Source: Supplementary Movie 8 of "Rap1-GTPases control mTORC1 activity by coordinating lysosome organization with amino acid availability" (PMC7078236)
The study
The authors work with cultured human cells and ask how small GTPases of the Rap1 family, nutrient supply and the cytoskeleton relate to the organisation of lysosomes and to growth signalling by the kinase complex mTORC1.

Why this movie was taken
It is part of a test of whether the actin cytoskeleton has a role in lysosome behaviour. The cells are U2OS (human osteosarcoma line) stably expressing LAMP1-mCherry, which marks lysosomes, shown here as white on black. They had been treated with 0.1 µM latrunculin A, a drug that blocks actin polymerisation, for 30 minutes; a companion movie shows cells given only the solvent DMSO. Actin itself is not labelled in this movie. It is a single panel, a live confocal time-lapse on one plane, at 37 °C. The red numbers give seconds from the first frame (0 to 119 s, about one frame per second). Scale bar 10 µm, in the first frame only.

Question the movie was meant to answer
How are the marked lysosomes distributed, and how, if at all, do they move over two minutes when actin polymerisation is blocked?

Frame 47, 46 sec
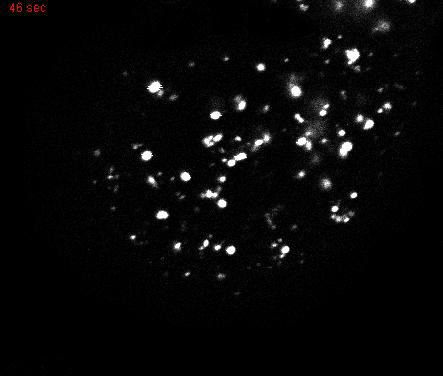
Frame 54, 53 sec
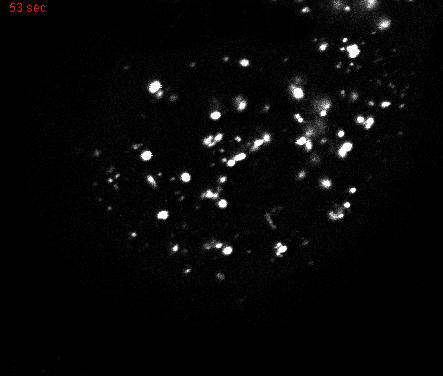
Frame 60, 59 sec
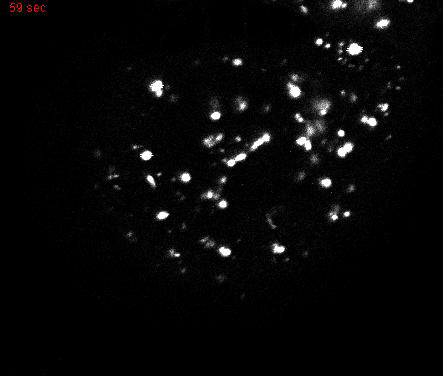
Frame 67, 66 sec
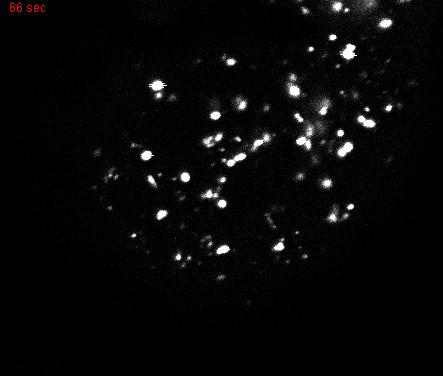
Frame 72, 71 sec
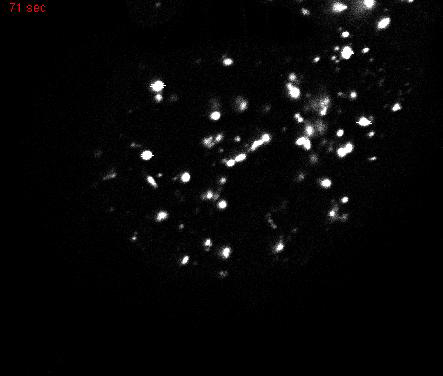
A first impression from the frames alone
A lysosome quiet for 40 s glides about 5 µm with steadily decaying speed, like a relaxing tether. Seen: this lysosome barely moves until about 44-46 s, then travels almost straight along the margin. From approximate positions on the contact sheets, speed falls from about 0.3 µm/s (47-51 s) to about 0.2, then 0.14, then under 0.1 µm/s (64-74 s). It stops near 77 s beside a fainter body and stays there to the end. The remaining distance roughly halves every 10 s, so the decay looks close to exponential. Knowledge: processive motors usually give runs of fairly constant speed broken by pauses, whereas a stretched element in a viscous medium relaxes with decaying speed. Inference: the movement could be recoil of a membrane tether, an ER-linked contact or a deformed microtubule, released at about 46 s and ending in docking. The notes called it probable motor transport. Motor pulling against growing load or crowding would also slow it. If latrunculin favours passive recoil over motor runs, the count of 'directed' moves here would be misleading.

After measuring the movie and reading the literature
A lysosome run that slows in steps
One lysosome sits still, then travels five micrometres to a neighbour, first fast and then about three times slower; similar slowing runs occur in the control cell, so ordinary stop-and-go transport is more likely than recoil of a stretched tether, although recoil was not directly tested.

The decisive tests of a recoil, labelling microtubules or ER and cutting the link, cannot be made from this film. What can be tested is the shape of the movement and whether the control shows it too.

A lysosome at the upper edge of the latrunculin-treated cell stays put for 46 s, leaves abruptly, covers 4.9 µm almost straight and stops at 77-79 s beside a dimmer LAMP1 body. Drift, repeated frames and centroid threshold do not explain this. The first reader saw the event correctly.

The smooth decay is the weak part. The lysosome goes at about 0.31 µm/s for eight seconds, then about 0.10 µm/s with hesitations, and is still at that speed on arrival. A single exponential fits worse than two straight lines. In a positive control, synthetic exponential glides with wobble taken from other lysosomes were mistaken for two lines in 9 of 178 cases and showed as large a preference in 3 of 178; 13 of 178 fitted an exponential as badly as the real track. A simple exponential is disfavoured rather than excluded, and an arbitrary always-slowing curve with wobble still fits.

The control matters more. In the DMSO cell one lysosome glides about 7 µm, slowing from 0.21 to 0.08 µm/s. There, 12 of 45 automatic runs cover most of their distance early, and 11 of these 12 follow a visible trace in kymographs, mostly fast travel followed by pauses. In the latrunculin cell it is 6 of 27, at least two of them doubtful. One DMSO run even prefers an exponential. Slowing is thus not particular to latrunculin in these two cells; with one cell each, no drug effect can be estimated.

The best account of this 1 event is ordinary stop-and-go lysosome transport, probably by motors on microtubules, perhaps slowed by load or crowding. That engine is inferred. Broadly varying lysosome speeds and run-and-pause vesicle movement are already described. Recoil or carriage by a moving microtubule remains possible without positive support.

The paper reports a modest rise in mean displacement with latrunculin. Its track map probably draws this glide as a slow blue line, joined to another vesicle by what looks like a linking jump; that is my reading, untested. Fig 4 shows lysosome distribution only.

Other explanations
(1) Passive recoil of a tether or ER link, ~8 %. For: abrupt start, front-loaded travel, smooth slowing plus wobble allowed. Against: single exponential disfavoured; steady final speed instead of an asymptotic tail; the neighbour, a possible anchor, does not move before contact. A thin LAMP1-negative tether would be invisible. (2) Carriage on a sliding or straightening microtubule, ~9 %. For: gives long straight moves. Against: no nearby spot was found moving with it (27 stationary reference spots; neighbour), but these need not be on the same microtubule. (3) Motor slowing under load, crowding or fewer engaged motors: a sub-type of the favoured reading, not separable here. (4) Drift, frame repeats, threshold bias or a swapped vesicle: <3 %, against by checks.

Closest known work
Nearest opened: PMC3908945, single-lysosome tracking with broadly varying active speeds (medians 0.56-0.67 µm/s). Same: variable-speed directed lysosome runs. Different: no latrunculin, no deceleration analysis. PMC12937800 (opened): vesicle run-and-pause motility with motors engaged in pauses and slower runs when fewer are engaged; Rab6A/Rab5 cargo. PMC9845747 (opened; only the abstract returned for my search words): stop-and-go endosome motion. PMC13015778 (opened): organelles co-migrating with moving microtubules; cites Kulic 2008, not available. PMC8316374 (opened): SNX19-ER tethering and endolysosome motility; only Methods passages returned. PMC4674899 (abstract only): endosomes stalling against an imposed elastic tether. Left as new: nothing beyond one more example of variable-speed lysosome travel.

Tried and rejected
Stretched exponential, power law and double exponential: all worse by BIC than two or three lines. Drift and threshold bias as cause: rejected. Strict test against any monotone slowing: inconclusive. My earlier statement that a single exponential is rejected was too strong and is narrowed after the synthetic control. Faint specks behind the lysosome as evidence for a shared track: no continuous trace. Could not be run: labelled microtubules/ER, ablation, other LatA cells with LAMP1 alone (none listed at this time scale among the descriptions I had), original uncompressed data. One script failed on syntax.

